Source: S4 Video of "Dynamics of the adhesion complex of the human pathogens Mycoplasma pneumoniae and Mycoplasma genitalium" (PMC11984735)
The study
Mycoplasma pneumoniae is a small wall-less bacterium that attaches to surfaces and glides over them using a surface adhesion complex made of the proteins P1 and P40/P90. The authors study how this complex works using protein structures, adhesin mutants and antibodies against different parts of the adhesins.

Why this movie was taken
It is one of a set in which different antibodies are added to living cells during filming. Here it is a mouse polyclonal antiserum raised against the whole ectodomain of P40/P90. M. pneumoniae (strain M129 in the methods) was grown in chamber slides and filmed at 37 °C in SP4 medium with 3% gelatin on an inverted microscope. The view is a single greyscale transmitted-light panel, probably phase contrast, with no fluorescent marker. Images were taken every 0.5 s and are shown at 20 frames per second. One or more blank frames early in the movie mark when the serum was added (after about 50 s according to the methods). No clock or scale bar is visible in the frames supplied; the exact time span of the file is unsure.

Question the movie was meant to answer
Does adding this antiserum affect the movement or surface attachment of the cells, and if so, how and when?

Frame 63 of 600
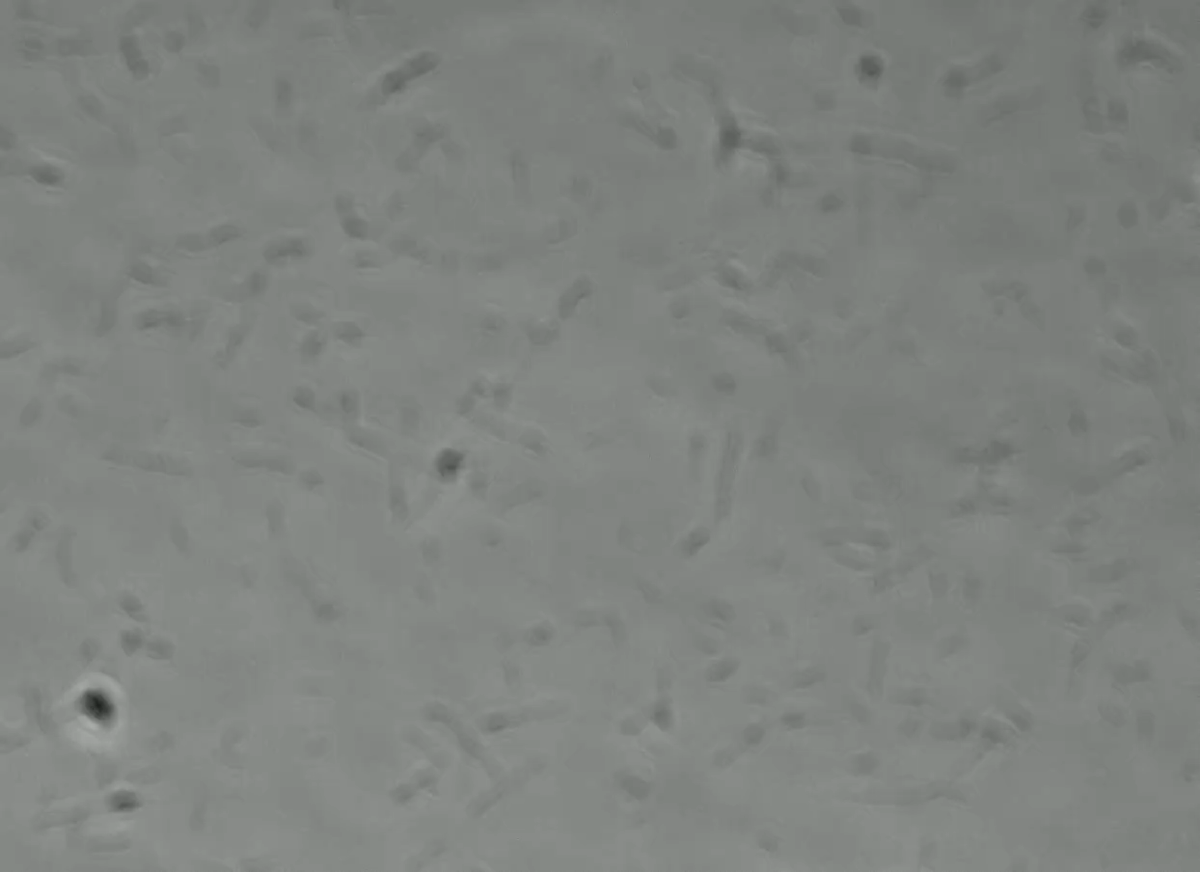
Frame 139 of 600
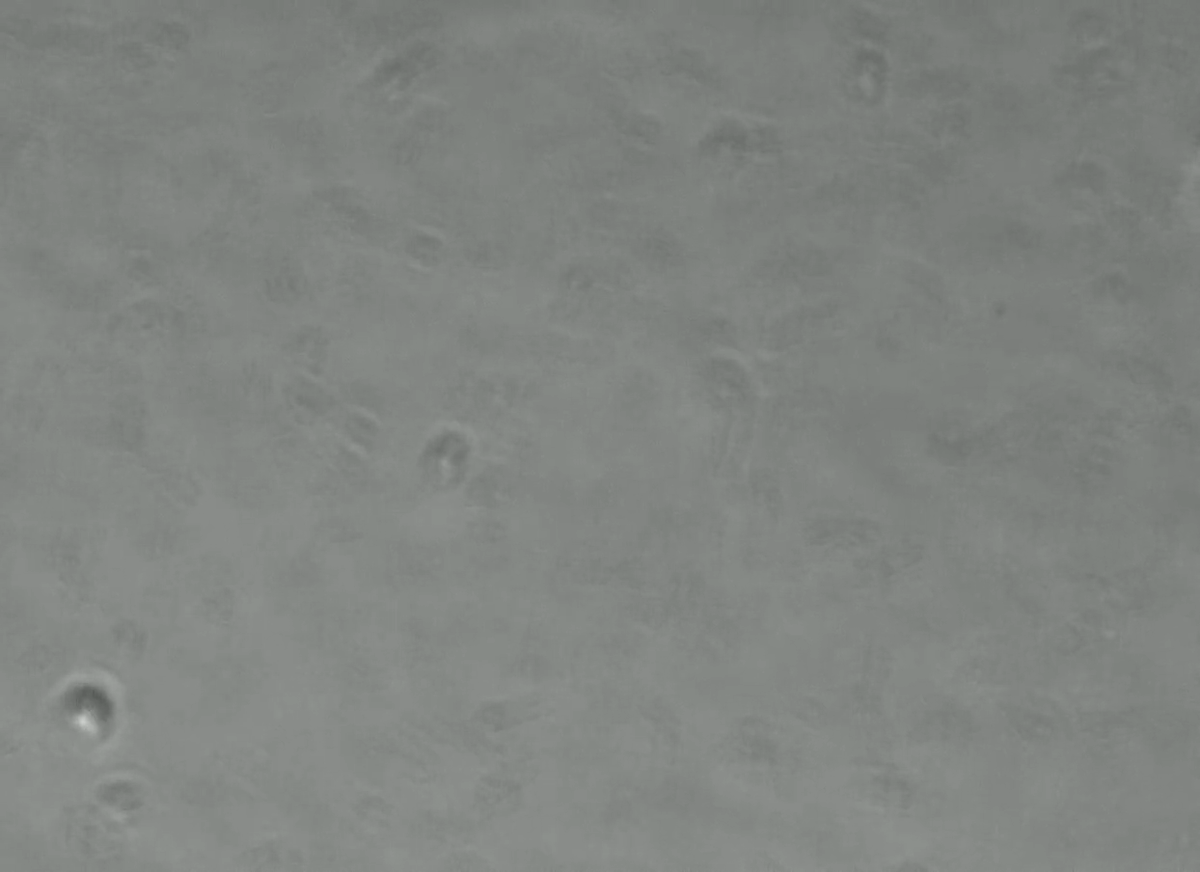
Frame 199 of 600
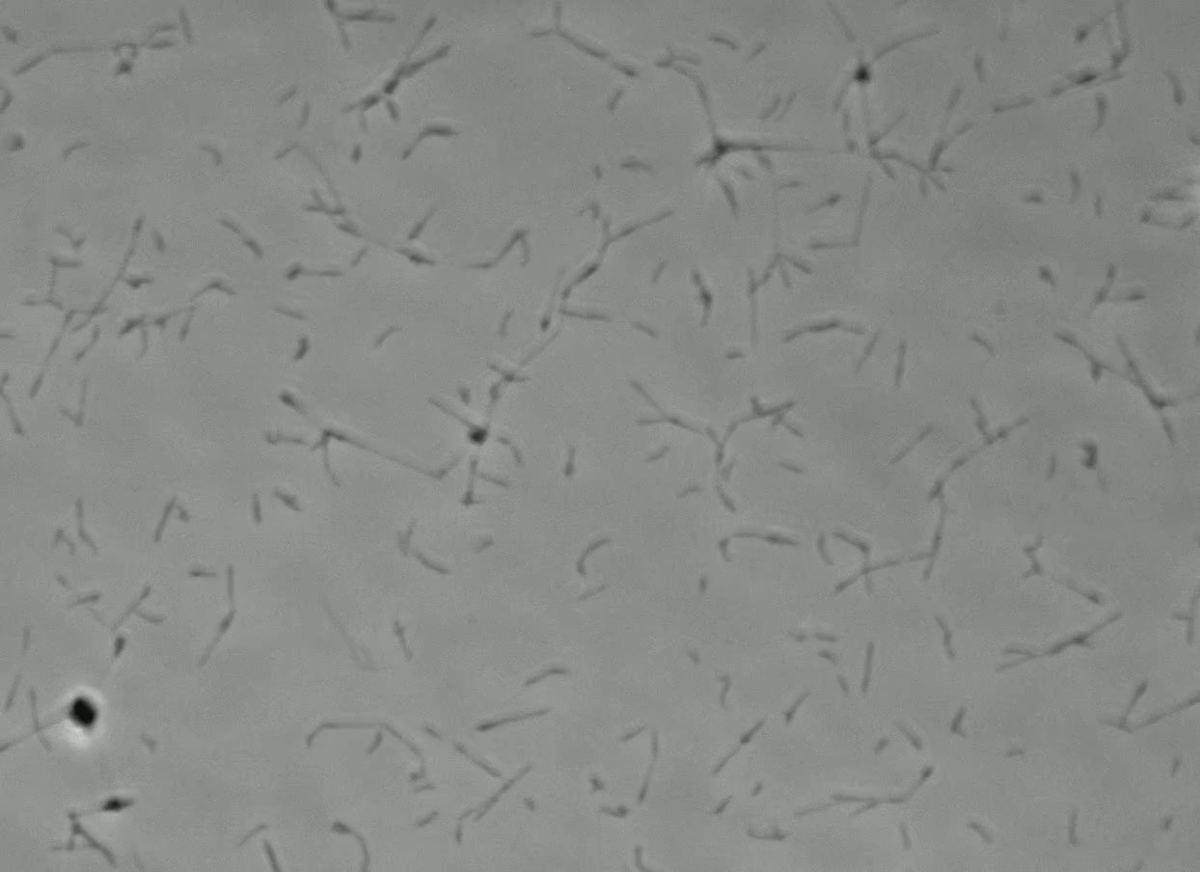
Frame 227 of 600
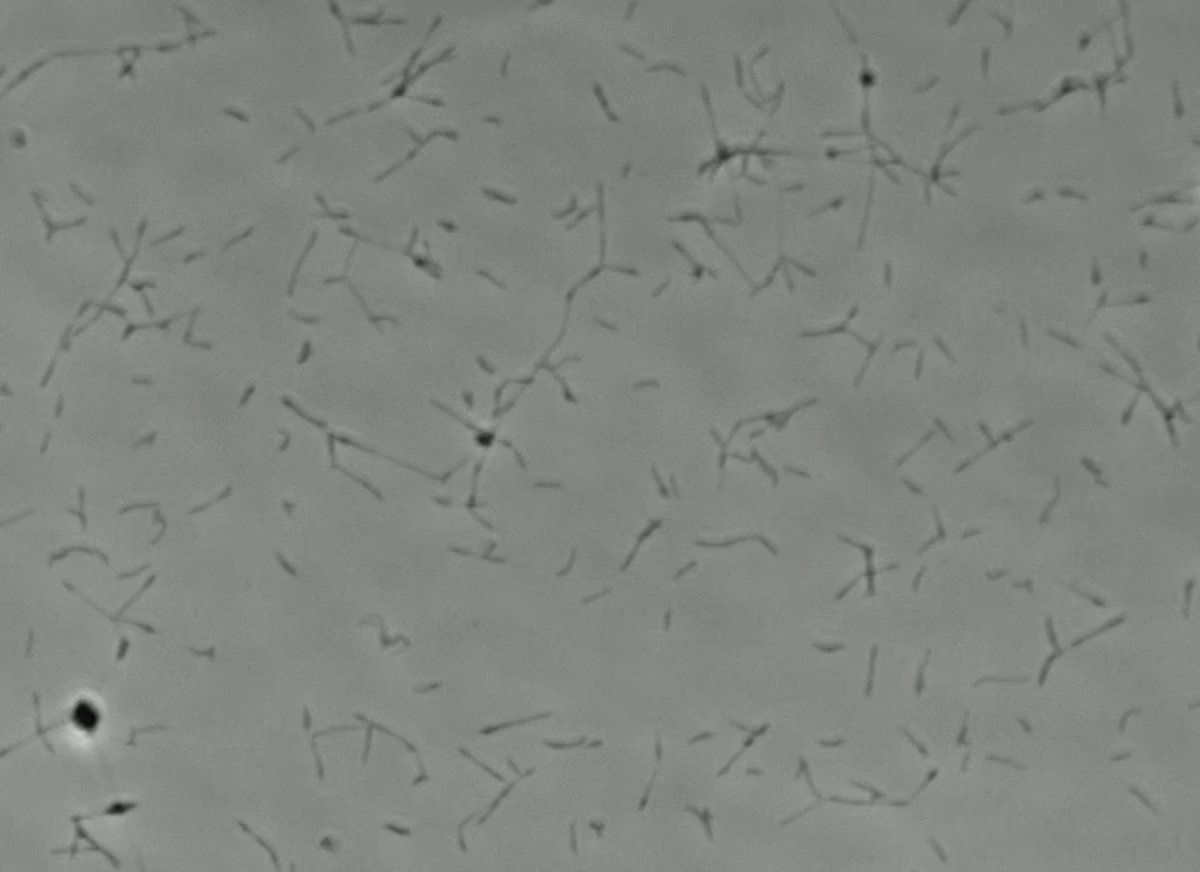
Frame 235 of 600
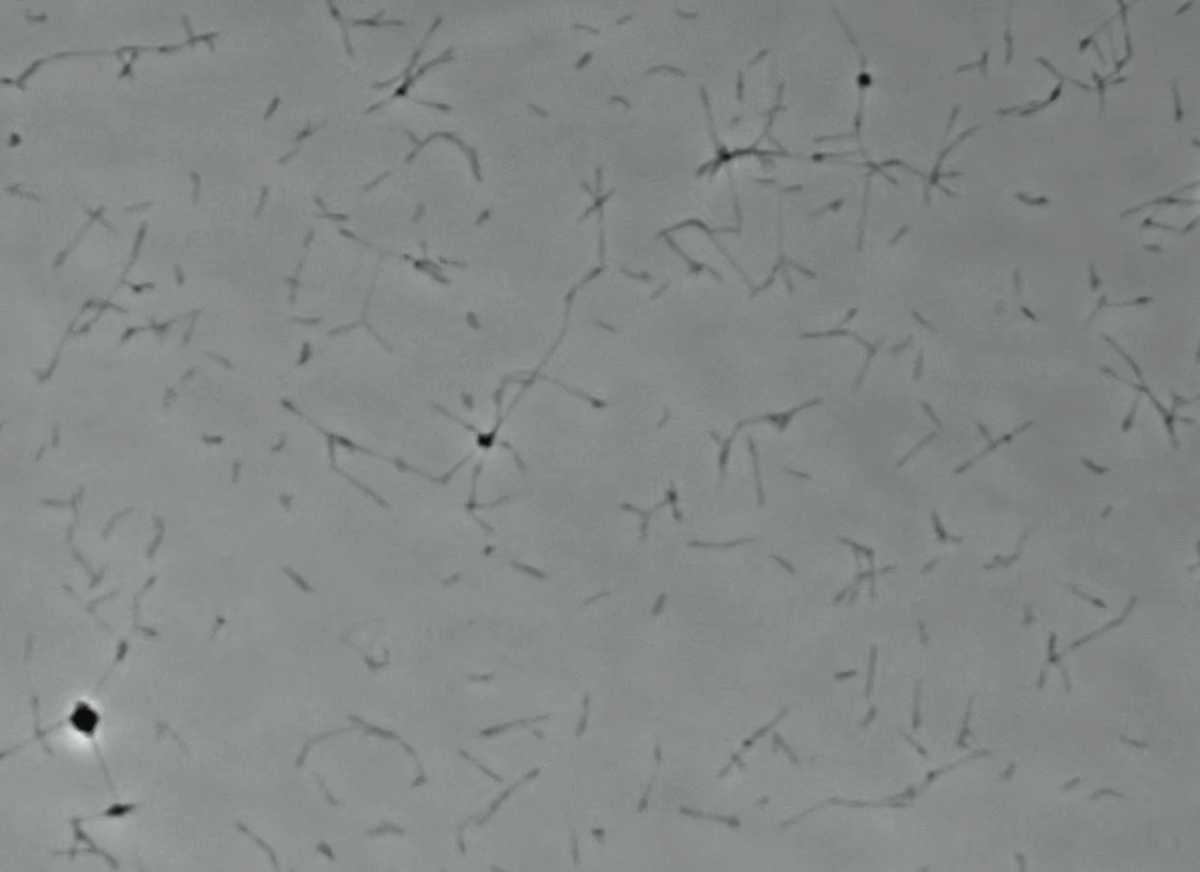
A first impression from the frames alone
The central clump's dark body changes place after serum, along its own branch, instead of staying anchored. The notes say this clump keeps its place. Read against three other landmarks that keep their mutual spacing, its dark body shifts by roughly a rod length or more toward the upper right between frames 120 and 188. Most of the shift seems to fall in the blurred interval between frames 139 and 154. It leaves the close-up crop, where it had sat at the lower right edge until frame 120. The other landmarks do not shift in this way, so stage drift cannot explain it. The direction follows the chain already leaving the clump in frames 35-86, and the body changes from elongated to a compact node with radiating arms. Inference: gliding cells joined to the clump pulled it along, a shift in a tug-of-war between opposed adhesion sites. Alternatively, one dark cell glided to the next node, or the body was replaced during defocus. If it was towed, the clump is a load that gliding cells can haul, and it cannot be used as a fixed reference.

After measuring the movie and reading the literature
A tethered bacterial clump shifts along its tether
In this one film, one dark knot of Mycoplasma cells held by thin strands left its place and moved about one and a half cell lengths along a strand while staying tied to its old anchor, and moved again around the moment one strand was lost; what pulled it was not tested.

What caused the movement could not be tested: both events fall partly in blur, the strands are not resolved, and there is no control film. The movement itself is real. A clump of Mycoplasma pneumoniae near the centre of the film, joined to its surroundings by thin strands, is one of four dark bodies tracked, and the only one that changed place substantially: 62 px at most in focus, against 9-18 px for the others.

Between focused frames 117-123 and 157-161 it moved 36-42 px relative to three separate landmarks, about one and a half object lengths. Before serum it held still to within 1 px. Blur shifts apparent positions by up to 12 px, too little to explain a shift that lasts. A single body is seen through the blur, though its total darkness fell by 20-25%. The old seat remains as a kink, still tied to the body by a strand to the end of the film. The body went up its own branch.

The same clump shifted again, about 15 px, between focused frames 522 and 527. No other lasting shift of that size over so few frames was found between focused frames. The lower strand fades over frames 523-526 and is absent at 527, while its foot stays. The body moved away from the lost strand. That fits a node balanced between pulls.

Two measurements speak against a stronger claim. Another strand, on the right, was lost between frames 440 and 452 and the body hardly moved (at most about 3 px): one of two strand losses inspected had an effect. And the speed is not decisive. A 13 px step appears in one frame, but steps that large also occur elsewhere in blur without lasting movement; between focused frames the motion is about 6 px/s, within free gliding. Elastic recoil is therefore possible, not shown, and towing by gliding cells remains open.

The first reader's tug-of-war is partly supported: this clump is not a fixed reference, and its strands matter. No serum effect can be claimed from one clump; the paper reports none on motility in gelatin (96.4% before, 95.7% after). Neither P1 serum film shows a comparable clump shift; one small tethered node in S2 crept 14 px.

The parts of the paper read do not mention clump movement. The nearest known work has single M. pneumoniae cells pulling beads (PMC8498583). What is new is a natural clump on strands changing place. Cutting one strand under steady focus, with a control, would decide it.

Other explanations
1) Towing by gliding cells joined to the strands. For: creep before the shift, direction along the branch, speed compatible with gliding, M. pneumoniae can pull a bead. Against: no cell seen dragging the body, but blur hides the fast part. About 0.3 as the main cause; overlaps with the force-balance reading.
2) The body is itself a gliding cell. For: a free dark body roams in S3, speed is compatible. Against: it stays tied to several strands, and the second shift coincides with strand loss. About 0.15.
3) Old body replaced by another. Against: seen continuously. For: 20-25% less darkness, so partial loss of material is possible. About 0.03.
4) Stage drift or parallax. Against: three landmarks and focused end frames. About 0.01.
5) Serum weakened the anchor. Follows serum by about 45 s at 0.5 s per frame, but n=1, no control, and the paper finds no motility effect in gelatin. About 0.1 as a contributor.
6) Flow after serum addition. Landmarks do not follow. About 0.03.

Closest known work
PMC8498583 (opened, passages), nearest: gliding M. pneumoniae M129 cells pull an attached bead; stall force 23.7 pN. Same: cells of this strain haul a load. New here: a natural clump on strands changing place; not shown that cells hauled it.
PMC8481357 (opened, passages): Flavobacterium johnsoniae microcolonies move and merge using gliding cells at their base. Same: clumps moved by surface motility. Differs: large colonies, hours, no strands.
PMC8475190 (opened, passages): says motility seems the primary force for cytokinesis in M. pneumoniae (citing Hasselbring 2006). Same: pulling between connected cells. Differs: division.
PMC4923136 (opened, passages): gliding review; nothing on clumps in passages read.
PMC1637613 (guessed id for Hasselbring 2006) was unavailable, so that work is unchecked.

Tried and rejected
Withdrawn: the claim that the second step is faster than gliding (at least 26 px/s), because equal one-frame steps occur in blur with no net shift. Rejected: stage drift, parallax, body replacement. First haloed-body tracker locked on a wrong object, redone. First S2/S3 tracker gave no output, redone; low-contrast seeds there are mostly gliding cells or lost tracks and were not interpreted. S3 frames about 80-230 have decoding artefacts. One script failed and was rerun.

